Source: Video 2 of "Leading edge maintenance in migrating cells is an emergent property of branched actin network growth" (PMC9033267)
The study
The authors film migrating cells at high speed and high magnification, trace the outline of the leading edge in each frame, and compare its shape over time with a computer model of actin filaments growing against a membrane. Most of the experiments use human neutrophil-like HL-60 cells under an agarose pad.

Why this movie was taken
It shows an example of a second cell type, a fish epidermal keratocyte, isolated from wild-type zebrafish embryos 2 days after fertilization. Keratocytes were plated on collagen-coated coverslips and imaged at 28 °C. No drug treatment is mentioned. The image is a single grey-scale panel that appears to be phase contrast, the method described for the HL-60 cells; there is no fluorescent marker. In phase contrast, a bright halo borders the cell edge and the cytoplasm looks darker. The printed clock runs from 0 to 58 s over 179 frames (about 0.3 s per frame, calculated from the clock). Scale bar 5 µm.

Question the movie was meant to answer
How does the shape of the leading edge behave over seconds in a migrating keratocyte, and how does this compare with HL-60 cells?

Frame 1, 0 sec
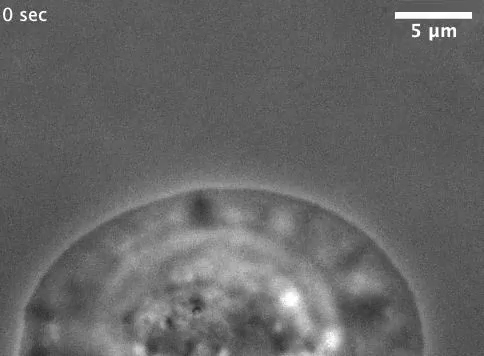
The front of a fish epidermal keratocyte is a lamellipodium, a thin sheet of branched actin wrapped around a thicker cell body that holds the nucleus and organelles. In keratocytes generally, Arp2/3 nucleates new filaments near the membrane, their barbed ends grow against it, and adhesions let the network grip the substrate so that growth becomes protrusion, while disassembly and myosin contraction farther back recycle actin and bring the body along. Filaments start and stop growing at random, so the edge should continually roughen. The movie asks how such bumps appear and fade over seconds, and whether this resembles the behaviour of HL-60 cells.

At the start, the keratocyte is well spread, with a smooth, convex front about 26 µm across where the field cuts it off. No filopodia, blebs or deep indentations break the outline, which suggests that growth is well balanced along the edge, though one frame cannot show that it is advancing. The lamellipodium is a band several micrometres deep, free of obvious organelles, around the granular body. Its dark and light patches, including a dark one just behind the front, probably reflect local differences in thickness or density; without an actin marker, phase contrast cannot say which.

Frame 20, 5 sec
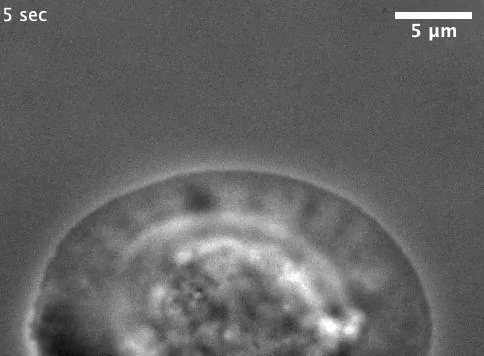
The keratocyte is now clearly crawling: actin assembly pushes the middle of the front forward by about 1.2 µm in roughly 6 s, close to 0.2 µm/s. The advance is steady, and the edge stays a smooth arc with no bump that grows or persists. Growth is therefore closely matched between neighbouring stretches, or small mismatches are levelled before they become visible here; the frames cannot tell these apart.

The cell body follows by nearly the same distance, keeping the lamellipodium's depth similar, as expected if assembly in front is balanced by disassembly and contraction behind. The dark patch advances less than the edge, so a clear strip of lamellipodium opens ahead of it. That suggests material added at the membrane, although the patch is not simply fixed to the substrate.

One flank draws inward by over half a micrometre, becoming irregular and darker inside, while the opposite flank moves slightly outward. The retracting flank has probably thickened as adhesion weakened or contraction pulled it in, which may mean the cell is turning slightly.

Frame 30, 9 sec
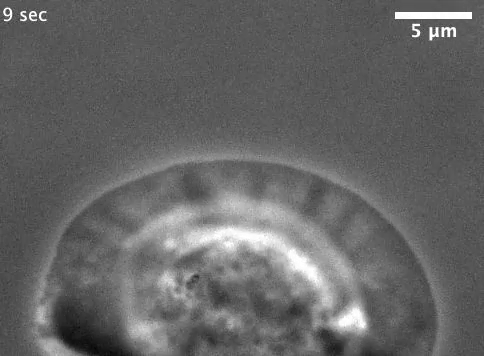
Actin assembly keeps driving the keratocyte forward at an unchanged pace: the middle of the front gains about 0.7 µm in 3–4 s, again close to 0.2 µm/s. The edge remains a smooth arc without a lasting bump, so growth stays coordinated over many micrometres. The cell body keeps pace, its front margin becoming a sharper, more even arc, so traction and contraction are probably carrying it along.

Inside the lamellipodium, the dark patch fades while holding its distance from the edge, and radial streaks grow clearer and also travel forward. This weakens my earlier use of the patch as a sign of new material being added ahead of it. These features may be moving variations in thickness or density rather than marks on an actin network fixed to the substrate.

The irregular flank draws in by another 0.5 µm, and a bright margin appears behind its dark zone, probably the trailing edge entering view. The opposite flank spreads slightly, so the asymmetry persists, consistent with a gentle turn or sideways drift.

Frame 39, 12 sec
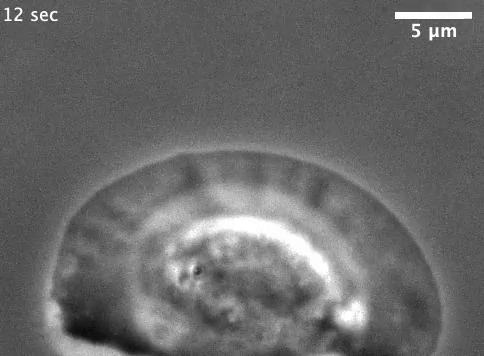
Balanced actin growth still carries the keratocyte forward: the middle of the front gains about 0.6 µm in roughly 3 s, close to the earlier rate. The cell body and a dark granule inside it advance by a similar amount, so the body is being transported without obvious distortion.

The front now shows its first hint of uneven growth, a faint corner on the shoulder beside the irregular flank, where a straighter stretch of edge meets the arc. A dark radial streak, which I had described as fading, is sharper again and reaches almost to this corner. Locally denser or thicker actin could link the two, but the match may be coincidental. The deviation is very shallow, and its lifetime will show whether the edge smooths it away.

On the irregular flank, the trailing margin moves further into view as the side draws in by about another 0.6 µm, supporting rear retraction, probably by contraction and adhesion release. The opposite flank barely spreads.

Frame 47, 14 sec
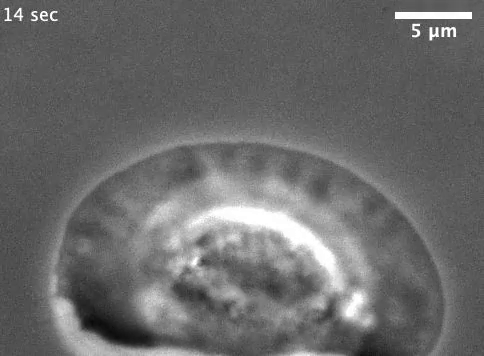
Actin assembly continues to push the keratocyte forward at an almost unchanged pace, with the middle of the front gaining about 0.5 µm in roughly 2–3 s. The shallow corner on the shoulder advances with the edge and begins to flatten, from roughly 60 to 40 nm proud of the smooth arc. A small mismatch in growth can therefore last a couple of seconds without running away, as expected if neighbouring stretches stay coupled, perhaps through membrane tension or filaments spreading sideways along the edge. The dark streak blurs and sits slightly deeper but stays behind the corner, so a link between locally thicker or denser lamellipodium and the extra protrusion remains possible.

The trailing margin moves inward by up to about 1 µm on the irregular flank, and more of the rear enters view. Contraction and adhesion release are probably pulling it in while the body keeps pace with the front. The tracked granule moves forward but loses contrast as the surrounding texture rearranges, suggesting that the body's contents are shifting or changing height, although focus could contribute.

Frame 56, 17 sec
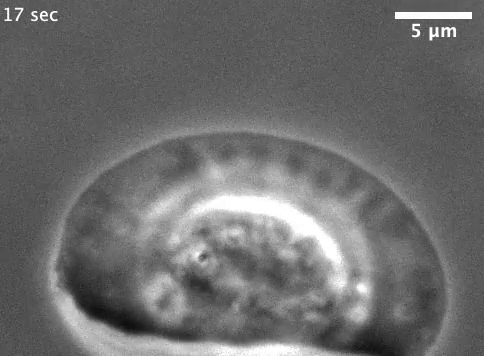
Actin assembly keeps the keratocyte moving at nearly the same rate, the middle of the front gaining about 0.7 µm in roughly 3 s. The shoulder corner does not grow but slides along the edge by about 0.7 µm toward the irregular flank, still roughly 45 nm proud of the arc. The mismatch is therefore spreading sideways as well as flattening slowly. Filaments growing at an angle to the membrane could carry it along the edge, but a single shallow feature cannot reveal the mechanism.

The rear now shows across most of the cell's width, and its margin beside the irregular flank moves forward by about 0.5–1 µm while that flank's outer edge barely shifts. Contraction and adhesion release are probably pulling the rear up behind the front.

The body's front margin advances with the leading edge, but the granule inside moves forward only about half as far. Nearby vesicle-like structures also sharpen or rearrange, so the contents are not carried rigidly. Rolling, described in other keratocytes (PMC6050267), is possible, as is internal flow. The lamellipodium's dark patches again travel with the edge, supporting moving variations in thickness or density.

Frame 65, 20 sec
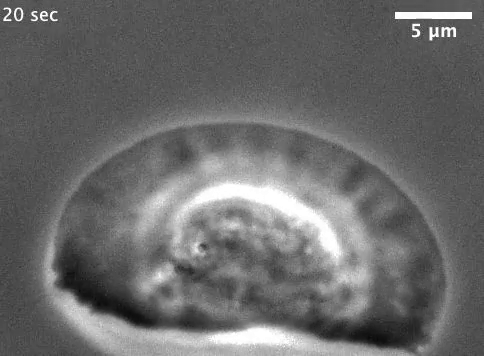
The keratocyte's rear is now catching up faster than its front advances. Actin assembly moves the middle of the front about 0.6 µm in roughly 3 s, while the middle of the trailing margin moves forward by close to 1 µm, shortening the cell slightly and bowing the rear inward. Contraction with adhesion release probably drives this. The rear beside the irregular flank lags and looks toothed, perhaps because remaining attachments resist the pull.

The shoulder corner is no longer distinguishable and no new bump replaces it, so the front's growth remains evenly matched. Dark radial streaks on the other shoulder sharpen and keep travelling with the edge without visibly deforming it.

The body's front margin advances about 0.7 µm and its bright rim wraps farther around the side near the irregular flank. The tracked granule now nearly keeps pace, so its earlier lag was not sustained, weakening the case for steady rolling. The irregular flank has stopped drawing in and the opposite one barely moves, giving no added support for a turn.

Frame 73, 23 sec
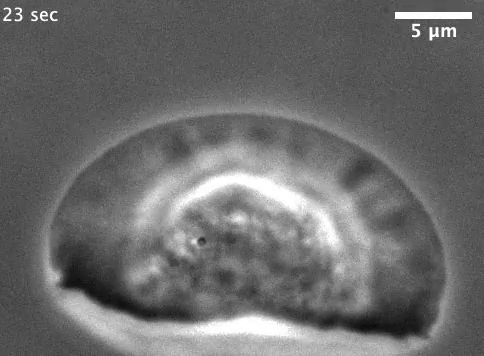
The keratocyte's rear keeps catching up with its front: actin assembly carries the middle of the front forward about 0.6 µm in roughly 3 s, while the middle of the rear gains about 0.9 µm, so the cell goes on shortening. Contraction is probably still drawing the middle up as fast as before. The leading edge stays a smooth arc, and no bump grows even where a dark radial streak beneath one shoulder deepens and travels with it.

Retraction is uneven along the rear. The corner on the toothed side barely moves forward, while the opposite corner swings up by about 0.7 µm. Adhesions probably still hold the slow corner, while the other has released. The flank above the slow corner now spreads outward slightly, reversing its earlier inward pull.

The body changes shape as it is carried along: its front margin goes from rounded to peaked and advances about 0.7 µm, while the tracked granule moves only about 0.4 µm. The granule's renewed lag reopens the possibility of rolling or internal flow, though local deformation of the body would also explain it.

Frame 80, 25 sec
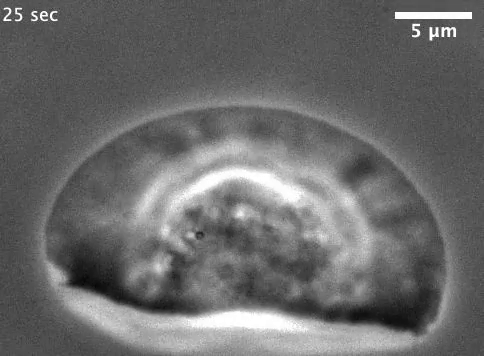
Actin assembly keeps the keratocyte's front growing evenly: its middle advances about 0.5 µm in roughly 2 s, close to the earlier rate, and the outline stays a smooth arc. The dark streak beneath one shoulder persists and travels forward, yet the edge above it neither bulges nor lags. Whatever thickness or density difference the streak represents, it does not measurably alter local protrusion.

The slow, toothed rear corner now begins to give way. Its tooth opens into an inward step of about 0.4 µm, while the flank just above spreads outward by a similar amount, continuing its reversal. The rear is probably peeling off its remaining attachments while actin still pushes that flank outward. The opposite flank hardly moves, so the cell widens slightly toward one side.

The middle of the rear and the body's front margin each gain about 0.4 µm. The tracked granule matches them this time, so its lag is intermittent, which fits local rearrangement within the body better than steady rolling.

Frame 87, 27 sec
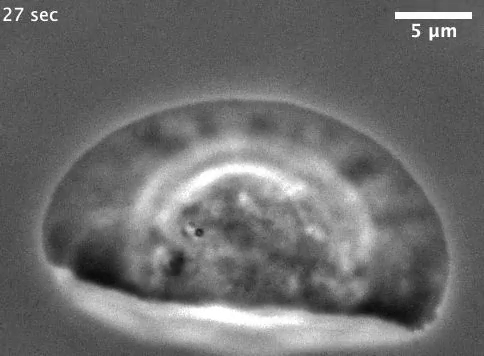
The keratocyte's slow rear corner is now being pulled in while the middle of its rear nearly stalls. The step at that corner flattens into an almost continuous margin as its inner part moves forward by about 0.6 µm, consistent with its last attachments peeling away under contraction. The middle of the rear gains only about 0.1 µm against about 0.4 µm at the front, so its catch-up is over and the cell starts to lengthen. The opposite corner's tip also barely advances, so the side that had swung up earlier is now the slower one.

The flank above the retracting corner creeps outward only slightly, but a greyer strip now separates its edge from the dark zone, perhaps a thinner region formed by continued actin growth.

The front remains a smooth arc. The dark streak beneath one shoulder fades without any matching change in the edge above it, so this streak does not seem to shape protrusion there.

The body's front margin rounds again from its peak, while the granule lags once more. Nearby, a dark spot steadily sharpens, suggesting that organelles are rearranging or changing height inside the moving body.

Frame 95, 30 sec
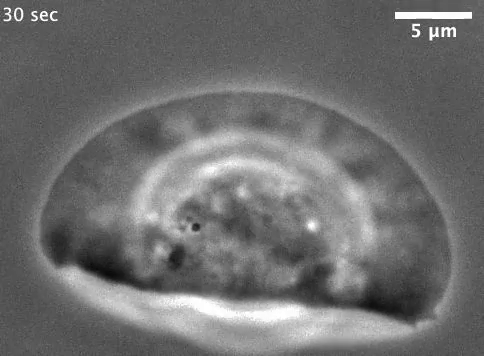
The keratocyte keeps its front evenly fed with actin growth: the middle of the edge advances about 0.5 µm in roughly 3 s, close to its recent pace, and remains a smooth arc. The dark patch beneath one shoulder blurs and hardly advances while the edge above it moves on, so these patches do not always travel with the front.

The rear resumes pulling in. Its middle gains about 0.4 µm after its stall, and the stretch just inside the formerly toothed corner gains slightly more, about 0.5–0.6 µm. The tip of that corner nearly stalls while its flank creeps outward, and the greyer strip there darkens. It may have thickened or become denser, so my idea that it was a thin, newly grown region looks weaker. The opposite corner draws in by roughly 0.4 µm and its margin becomes notched, perhaps as attachments release one by one.

Inside the body, the front rim dims, a vesicle-like spot sharpens and small structures emerge beside the granule, which moves about 0.3 µm forward and slightly sideways. Organelles are probably shifting height or position, although focus could contribute.

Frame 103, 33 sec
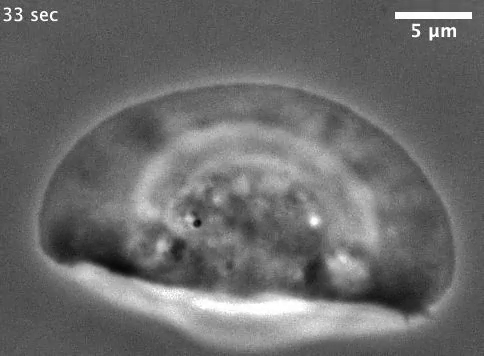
The keratocyte's front keeps advancing as one coordinated arc, while the middle of the rear now lags. Actin growth adds about 0.5 µm at the middle of the front in roughly 3 s, but the middle of the trailing margin gains only about half that, so the cell lengthens slightly. No bump emerges even where shoulder streaks are visible, so protrusion stays well matched along the edge.

Retraction has shifted sideways. The rear just inside the formerly toothed corner draws in by about 0.5 µm, while fine, short projections appear at the notched corner opposite. These are probably attachments or membrane being stretched as the margin pulls away. The flank above the notched corner spreads outward by about 0.3 µm, slightly widening the cell.

Inside the body, the front rim fades and a small dark spot appears. The tracked granule and bright vesicle-like spot move forward about 0.3 µm, but structures near the body's rear sides gain about 0.5 µm, again suggesting local rearrangement or deformation.

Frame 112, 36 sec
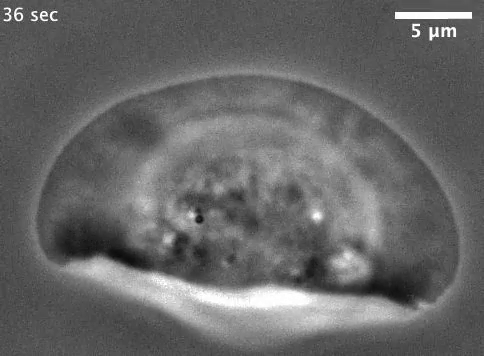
Even actin growth keeps the keratocyte's front advancing, while the middle of the rear resumes pulling in. The front gains about 0.55 µm in roughly 3 s and the mid-rear about 0.5 µm, so the lengthening seen before nearly stops. The leading edge remains a smooth arc with no clear bump, and the dark shoulder patch softens without changing the outline above it.

Retraction is again uneven at the formerly toothed corner: the margin just inside it moves forward by up to about 0.75 µm while its tip hardly shifts, reopening a small step. Remaining adhesions probably hold the tip. At the opposite corner, the fine projections give way to a shallow notch, as if strained attachments had released. The flank above it spreads by up to about 0.25 µm.

The body's double front rim blurs. Its granule moves only about 0.2 µm, but a bright structure near the rear moves about 0.6 µm and closes on it. Contraction may be compressing the body from behind; rolling cannot be excluded.

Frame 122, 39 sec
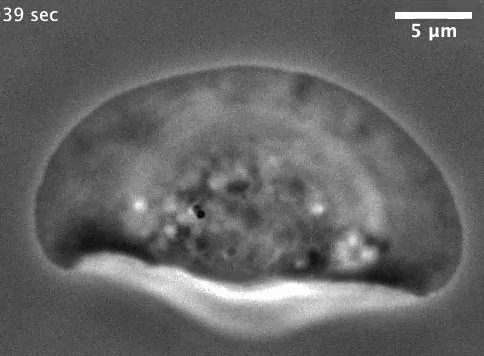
The keratocyte's front now grows slightly unevenly. Actin growth advances the middle of the front about 0.6 µm in roughly 3 s, but a stretch of the shoulder above the notched rear corner falls about 40 nm behind the smooth arc while its neighbour protrudes by a similar amount, forming a shallow corner. A dark patch appears just behind the protruding part, as a streak lay near the first corner. Locally thicker or denser lamellipodium may go with the extra protrusion, though phase contrast cannot show which leads.

The notched rear corner gives way. Its margin moves forward by about 0.8 µm and the notch smooths out, probably because some of the last adhesions there yielded to contraction. The flank above still creeps outward slightly. At the formerly toothed corner the tip hardly advances while the margin inside it draws up, deepening the step into a hook, so remaining attachments probably hold that side. The mid-rear gains only about 0.3 µm, so the cell lengthens again.

Inside the body, the bright structure near the yielding corner moves about 0.9 µm and resolves into several vesicle-like parts, while the granule gains only about 0.35 µm and a second dark spot appears beside it. Uneven rear retraction could push the contents locally, though rolling or a height change remains possible.

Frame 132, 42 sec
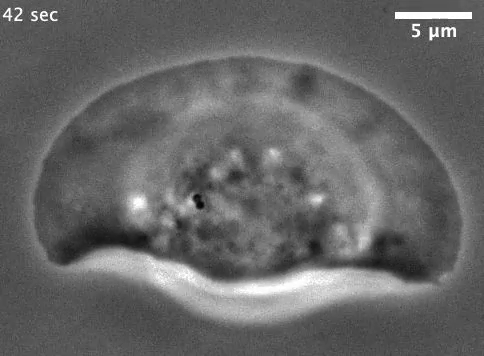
The keratocyte's front now carries its sharpest corner so far, on the shoulder above the retracting rear corner. Actin growth still advances the middle of the front about 0.6 µm in roughly 3 s, but the shoulder mismatch has grown to about 60 nm proud of the smooth arc, beside a flattened stretch about 60 nm behind it. Its growth is already levelling off, so neighbouring stretches are probably being held together by membrane tension or by filaments spreading sideways. The dark patch deepens directly behind the corner, supporting an association between such patches and local protrusion.

The yielding rear corner keeps pulling in but is not completely free. The margin just inside it moves forward by about 0.7–0.9 µm, while a small jagged tooth appears at its tip, probably membrane or a remaining adhesion under strain. The flank above nearly stops spreading. The mid-rear gains only about 0.3 µm, leaving the body bulging backward between two faster-retracting stretches.

Inside the body, the front rim sharpens and the paired dark granules now move about 0.65 µm, matching the front. The vesicle cluster near the jagged corner moves about 1 µm, then loses its distinct parts. This uneven motion again favours local rearrangement, with changes in height also possible.

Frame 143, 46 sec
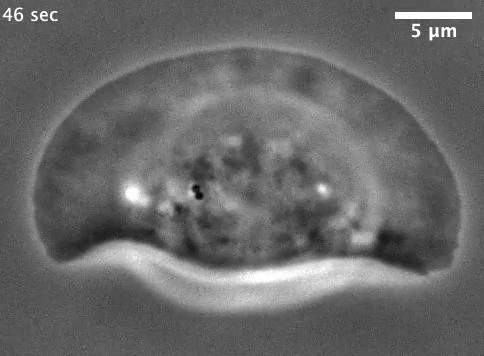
The middle of the keratocyte's rear now catches up, reversing its recent lag. Its margin moves forward by about 0.75 µm in roughly 3–4 s, more than the front gains, so the backward bulge flattens. Contraction is probably drawing the body up after the earlier delay.

The jagged corner peels inward: its tooth shifts toward the body by nearly 1 µm, leaving a small step below a finely serrated flank, as if attachments or strained membrane there are yielding in turn. The opposite tip hardly moves and probably remains anchored.

Actin growth advances the middle of the front by about 0.6 µm. The shoulder corner held its height for the first part of this interval and is now flattening, from about 60 to 45 nm, while drifting slightly outward along the edge. The dark patch behind it lags and fades over the same seconds, so bump and patch are declining together, as if the local excess of growth were being levelled.

Inside the body, the paired granules and the bright vesicle-like spots move forward about 0.6 µm, roughly with the front, though the spots also drift apart sideways. The cluster near the jagged corner breaks up, its rear part gaining only about 0.3 µm, so local rearrangement continues within broadly shared transport.

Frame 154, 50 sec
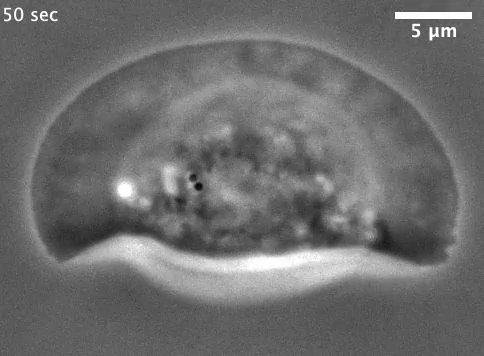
The keratocyte's rear is catching up even faster: its middle gains about 0.9 µm in roughly 3–4 s, while actin growth adds only about 0.5 µm at the middle of the front, the slowest advance so far. The cell shortens, probably because contraction is drawing the body up.

The shoulder corner has now flattened almost completely into the arc, and the dark patch behind it has faded further. The bump therefore did not run away, and its decay fits a process that levels growth along the edge.

The jagged rear corner peels in. Its tip moves forward by about 0.6 µm, absorbing the small step above it, so the rear margin runs almost directly into the flank. Fine serrations persist there, probably strained membrane or the last small attachments. The opposite tip stays essentially fixed while the margin inside it rises about 0.4 µm, consistent with one corner still anchored as contraction bows the rear between them.

The paired granules move about 0.65 µm forward and separate slightly, but the brightest vesicle-like spot gains only about 0.25 µm while shifting about 0.5 µm toward the nearby flank. The spot on the opposite side dims and breaks up. This divergence favours local flow or deformation over rigid transport, though changing height could explain the dimming.

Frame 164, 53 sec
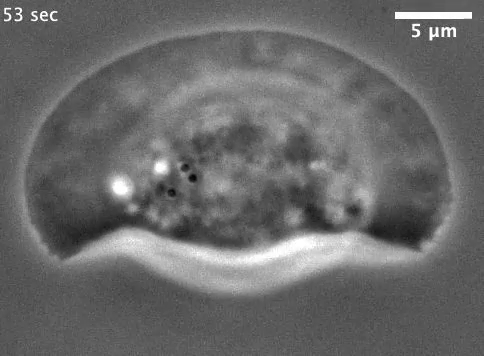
The keratocyte's jagged rear corner gives way more decisively: its tip moves about 1.5 µm inward and nearly 1 µm forward in roughly 3 s, leaving an oblique, scalloped flank. Contraction is probably peeling that side off its attachments a few at a time, with the scallops marking the points that still resist. The rear margin just inside rises by about 1 µm, twice as far as the mid-rear, while the opposite tip creeps forward only about 0.25 µm and seems still held.

The flank above the jagged corner draws in about 0.4 µm as the opposite flank spreads slightly less, and the paired granules shift sideways the same way. The cell is therefore drifting or turning slightly toward its anchored side, opposite to the turn I first suspected.

Actin growth advances the front about 0.6 µm, slightly faster again, as a smooth arc undisturbed by the uneven rear.

Inside the body, an elongated bright patch beside the paired granules condenses into a compact spot, and a third dark granule appears nearby, favouring changes in height. The spot that broke up on the opposite side stays dim.

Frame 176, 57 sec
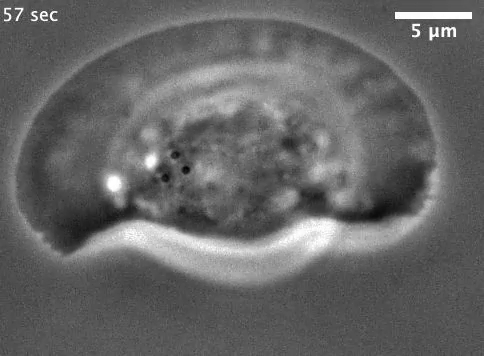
The keratocyte's jagged rear corner collapses: its tip first slides inward, then within about a second the point rounds off and the flank above it turns ragged and pulls in by about 1.1 µm. The last attachments there probably failed under contraction in quick succession. The dark zone inside spreads up the retracting flank, so the lamellipodium is probably thickening as it folds in.

The opposite tip gains only about 0.4 µm while its flank spreads about 0.5 µm, and the cell's front leans toward that side. This strengthens the case for a turn toward the anchored side; in other keratocytes, uneven rear release can steer the cell.

Actin growth advances the middle of the front about 0.75 µm in roughly 4 s, near its usual rate. The edge has no small-scale bumps, even above sharpened dark streaks on the retracting shoulder.

Inside the body, vesicles near the collapsed corner move forward about 1.1 µm, but the brightest spot moves only about 0.2 µm. The three granules also change spacing, so its contents are shearing or rearranging.

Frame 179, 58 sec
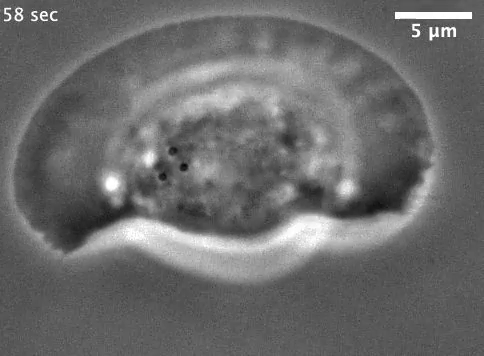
The keratocyte's collapsing corner keeps folding in: over about 1 s the ragged flank above it draws inward by roughly 0.2–0.4 µm and becomes a steeper, stepped slope, as expected if contraction is still peeling remaining small attachments. The opposite tip hardly moves while its flank spreads slightly, and the granules drift the same way, so the lean toward the anchored side continues.

Actin growth still advances the middle of the front about 0.2 µm, and the arc is free of visible bumps. Across the whole movie, two shallow shoulder corners stood out, one on each side, each about 60 nm proud of the arc at most. Both rose over several seconds, then flattened within about 10 s of their peak without running away, so growth mismatches are kept small even while the rear releases unevenly. This cell alone cannot show whether HL-60 edges use the same mechanism.

Inside the body, a diffuse vesicle-like patch near the collapsed corner becomes compact and bright within about 0.3 s, probably a height change or a newly exposed vesicle.

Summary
A keratocyte crawls by growing branched actin against the membrane of its broad lamellipodium, while contraction and adhesion release bring up the rear. Neither actin, myosin nor adhesions are labelled here, so their roles are inferred from other work.

Over 58 s the middle of the front advances about 11 µm. Its rate is close to 0.20 µm/s until about 33 s, dips to 0.15 µm/s at 42–50 s and recovers to 0.19 µm/s. Its outline stays a nearly smooth arc. Two shallow corners, each about 60 nm proud of the arc at most, appear and fade: one on one shoulder (sharpest at 12 s, gone by 20 s) and one on the other (from about 37 s, highest at 41–45 s, almost gone by 50 s).

The rear is less even. Its middle outpaces the front until about 24 s, lags to 42 s as the cell lengthens by over 1 µm, and catches up at 42–50 s, while the corners catch and release at different times. From 53 to 58 s one corner collapses as the opposite one stays held, and the cell shifts about 1 µm toward the held side. The body is carried forward at nearly the front's pace while its contents rearrange.

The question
The movie largely answers the keratocyte part. The traced front keeps a smooth arc, with deviations of typically 10–20 nm that fade within seconds. Those several micrometres long stay correlated for about 3–5 s, whereas those of 1–2 µm lose their correlation within about 1–3 s, so longer bumps last longer. Neither corner ran away, which fits growth mismatches being levelled. Tracing noise contributes most at the shortest lengths. The movie does not show the mechanism. No HL-60 cell appears in it; in the paper's vehicle-control HL-60 movie, measured the same way over a 10 µm stretch, the front deviates by about 22 nm in a typical frame against 13 nm here, and also fluctuates over seconds. That is one cell of each type under different conditions, so only a rough comparison.

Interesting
1. Uneven rear release and turning. One corner collapses at 53–58 s while the other holds and the cell leans toward it. Rear adhesion may help steer the cell. The sequence is clear, but cause is uncertain from one event. Tests: label adhesions and myosin, film longer, or release one corner by local myosin activation and see whether a turn follows.

2. Dark patches behind protruding stretches. Both corners had a dark streak or patch just behind them, and the second patch deepened and faded with its corner (39–50 s). Along the traced front, darker lamellipodium tended to lie behind slightly protruding edge (correlation about -0.4 to -0.6), but not in every interval. Local thickness or actin density may therefore go with extra protrusion. The association is fairly clear; which comes first, and what the patches are, is not. Test: actin speckle imaging with thickness measurement, correlated with edge velocity.

3. Rearranging body contents. One dark granule is clear at 30 s, two at 42 s and three at 58 s, with changing spacing. Rolling, which has been filmed in other keratocytes (PMC6050267), internal flow or height changes could explain this; rearrangement is likely, its cause open. Test: three-dimensional tracking of labelled organelles and nucleus.

